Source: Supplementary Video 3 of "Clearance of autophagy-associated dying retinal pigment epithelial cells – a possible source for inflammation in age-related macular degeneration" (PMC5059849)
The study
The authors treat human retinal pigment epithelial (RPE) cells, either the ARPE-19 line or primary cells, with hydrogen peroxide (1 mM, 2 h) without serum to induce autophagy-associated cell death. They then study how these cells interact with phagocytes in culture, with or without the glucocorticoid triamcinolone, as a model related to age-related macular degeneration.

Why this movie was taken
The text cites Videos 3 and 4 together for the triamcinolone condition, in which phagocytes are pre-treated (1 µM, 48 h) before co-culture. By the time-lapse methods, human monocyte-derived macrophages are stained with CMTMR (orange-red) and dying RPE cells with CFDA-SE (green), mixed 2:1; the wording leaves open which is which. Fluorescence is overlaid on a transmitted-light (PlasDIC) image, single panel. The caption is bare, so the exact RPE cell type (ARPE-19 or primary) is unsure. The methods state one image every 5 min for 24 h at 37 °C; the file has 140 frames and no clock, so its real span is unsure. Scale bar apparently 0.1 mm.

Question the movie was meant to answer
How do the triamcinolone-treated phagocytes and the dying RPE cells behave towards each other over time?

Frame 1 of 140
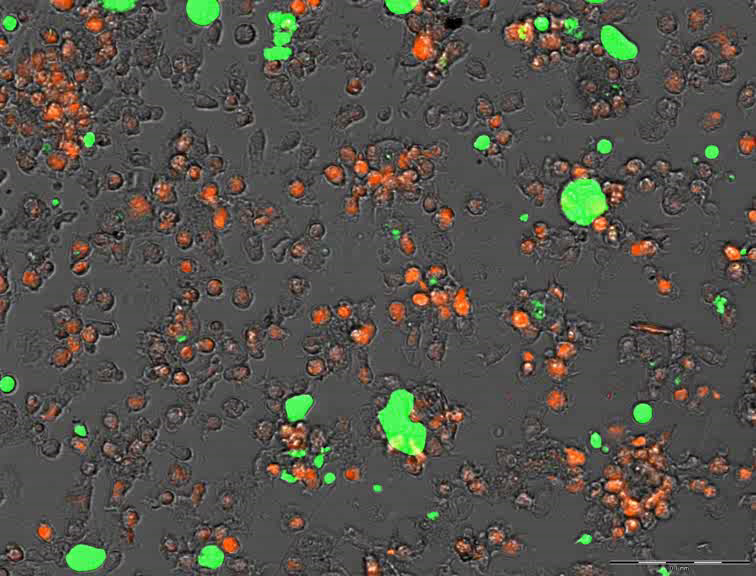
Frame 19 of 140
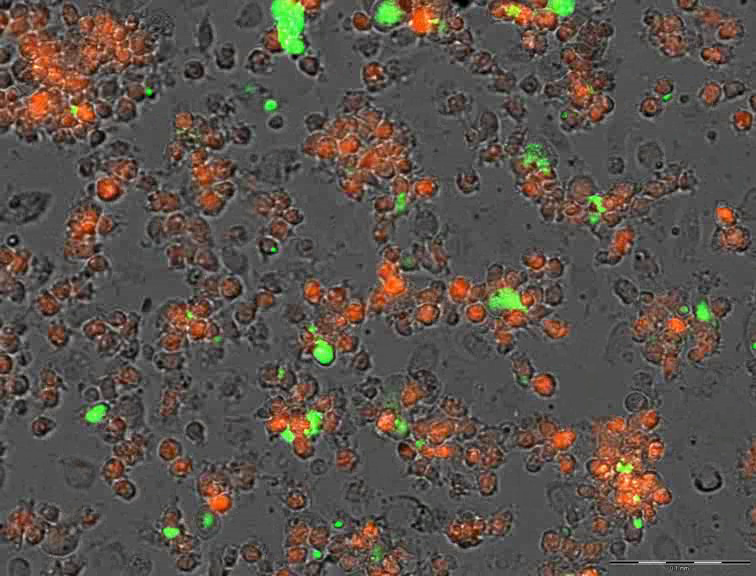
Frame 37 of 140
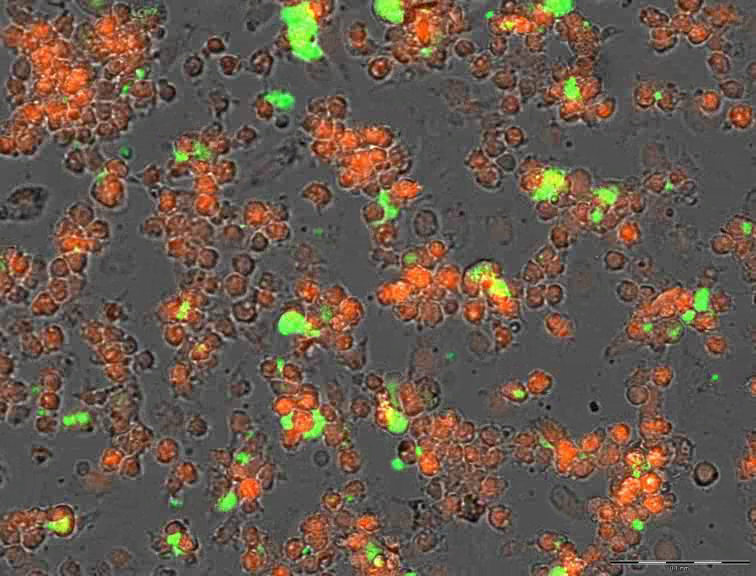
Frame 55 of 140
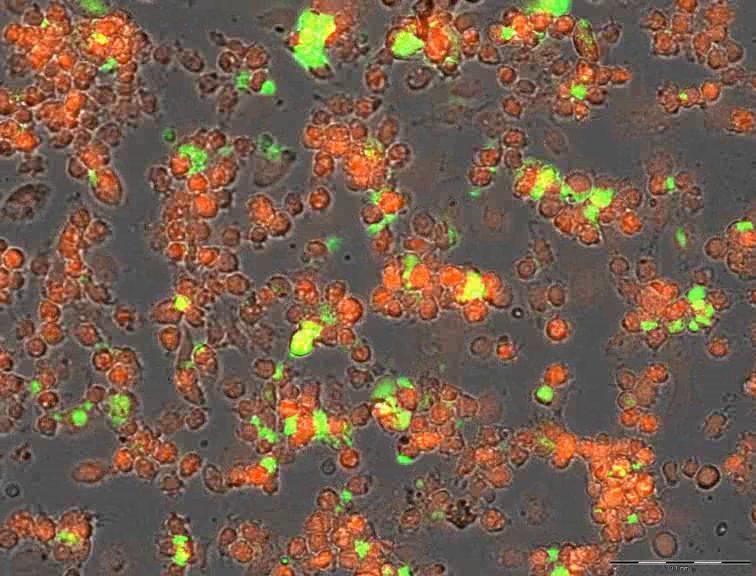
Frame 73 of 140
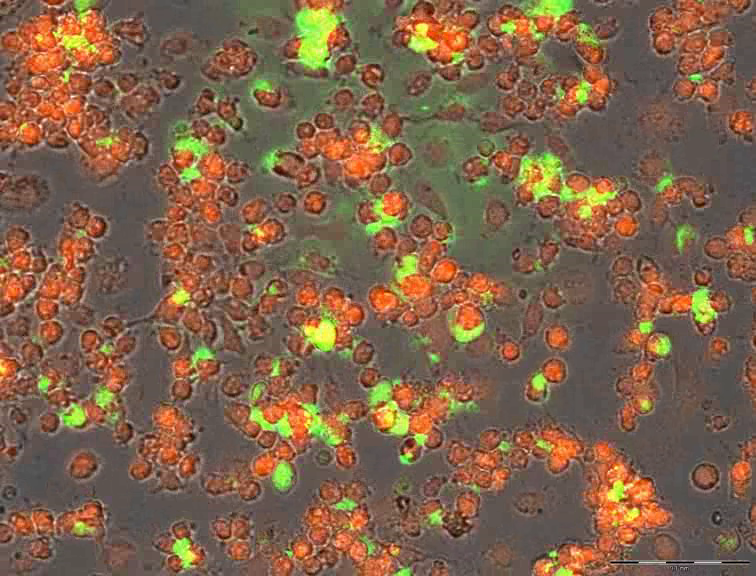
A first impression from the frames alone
RPE corpses lose their CFDA-SE abruptly while their outline remains, before any engulfment. Seen in frames and notes: one corpse is fully labelled at frame 12 and empty at frame 13 with its transmitted-light outline still standing; another dims inside its outline over frames 6 to 9. Established: CFDA-SE becomes protein-bound, so fast loss needs membrane failure or bleaching. Inference: all-or-none bursting of single corpses at different times argues against uniform bleaching and suggests secondary necrosis ahead of phagocytosis. Loss of label would then overstate clearance by macrophages, which matters for any count-based phagocytosis assay.

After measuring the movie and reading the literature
Dying cells can empty before being eaten
One dye-filled dying retinal cell lost all visible dye between two frames while its outline stayed in place, with no macrophage seen swallowing it, and three others lost dye over several frames, so vanishing green does not always mean a cell was eaten.

The test that would settle the cause, entry of a membrane-impermeant dye, was not part of these movies. Membrane rupture is therefore an inference here; what follows separates it from what is seen.

Orange macrophages move among green dying retinal cells. Four green bodies were followed whose outline stayed while their green fell. One of the four behaves as the first reader described: a small round body, steady for twelve frames and without visible green at frame 13, its ring in place and its interior turned from smooth to granular. A green bud appears one frame earlier. Orange signal stays low within the ring to frame 20 and then rises, so a macrophage may overlap or enter the shell later.

A second, elongated body loses the last of its green between frames 3 and 4 and leaves a granular shell, but was already shrinking in green area. The other two fade over about five to ten frames. One of these is the large body named by the first reader; macrophages gather on it and some hold green afterwards. "Abrupt" and "before any engulfment" do not describe it.

Uniform bleaching does not fit a flat trace followed by nothing while another clump brightens. Display clipping probably makes partial loss look total. In Video 4, which is less clipped, two corpses drop by about 60% in one frame and keep a speckled residue; one rebounds briefly, and orange cells are close to both. The automatic search found nothing in Videos 1 and 2, but it also missed those two Video 4 cases, so it says nothing about absence.

Necrotic lysis remains the best explanation, most firmly for the small round body. Primary versus secondary necrosis, a macrophage trigger and a triamcinolone effect are all untested.

The paper measures PI-positive cells after this treatment and says a minority of corpses were necrotic; I found no mention of corpses losing CFDA. Blebbing and permeability in H2O2-treated ARPE-19 were already known (PMC3877549), as was release of preloaded label in secondary necrosis. What is left is a small visible example within this co-culture.

The practical point is conditional. The assay counts macrophages carrying both dyes, so corpses emptied first would lower that score; only counting vanished green bodies would overstate clearance. How often this happens was not measured. It is an ordinary kind of event, worth a caution rather than a claim.

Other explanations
Display clipping turning a large partial loss into an apparent total one: about 60% as a contributor, since Video 4 is less saturated and shows residue. It cannot make the fall itself, because the signal goes from above the ceiling to below the floor.
Photobleaching: under 3% for body 1 (flat 12 frames, then zero, with a texture change); 15-20% as a contributor to slow fading, where a clipped signal could hide a decline.
Focus change or a corpse leaving an underlying cell: about 8% for body 1, because the ring is unmoved at 12-13, though it shifts at 14; about 15% for body 2, whose shape changes over frames 1-4.
Nibbling or engulfment: about 5% for body 1 up to frame 20; about 35% as a contributor for the large round body; about 25% as a contributor in the Video 4 pair, given close orange cells.
Splice or codec fault: under 2%, as neighbours continue normally and frame differences are smooth.

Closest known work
Nearest: PMC3877549 (opened in part). H2O2- or tBHP-treated ARPE-19 show PI entry and blebs from 1 h, HMGB1 release and RIPK3-dependent necrosis. Same stress and membrane failure; no CFDA, no macrophages, no single-corpse emptying in the passages read. 
PMC8720079 (opened in part): efflux of preloaded dextrans in secondary necrosis; same principle, other cells. 
PMC12401683 (opened in part): NINJ1-dependent rupture and content release from apoptotic bodies; same kind, other cells. 
PMC6412543 (opened in part): same group and CFDA/CMTMR assay; allows for a small secondary necrotic fraction, no label loss in the passages read. 
PMC5059849 (source, opened). 
Left as new: only that label loss with a standing outline is visible in this CFDA/CMTMR co-culture, in a few bodies.

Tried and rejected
Detector hits at main frames 5, 22, 46, 52 and 57 rejected on viewing: objects that leave, reappear or pass through. Hits at frame 1 (482,142), frame 4 (593,435) and frame 25 (214,512) were not individually resolved and are not counted. The large clump at frames 3-5 breaks up among orange cells. All 3 Video 4 detector hits are uncounted: at frames 6 and 31 a dark sphere may be an emptied body but identity is unsure, and at frame 8 the remaining outline is smaller and beside a macrophage. The detector missed both accepted Video 4 cases because residue remains, so it cannot show absence. Late green haze rejected as evidence of released dye: red background rises too and haze occurs in other movies.

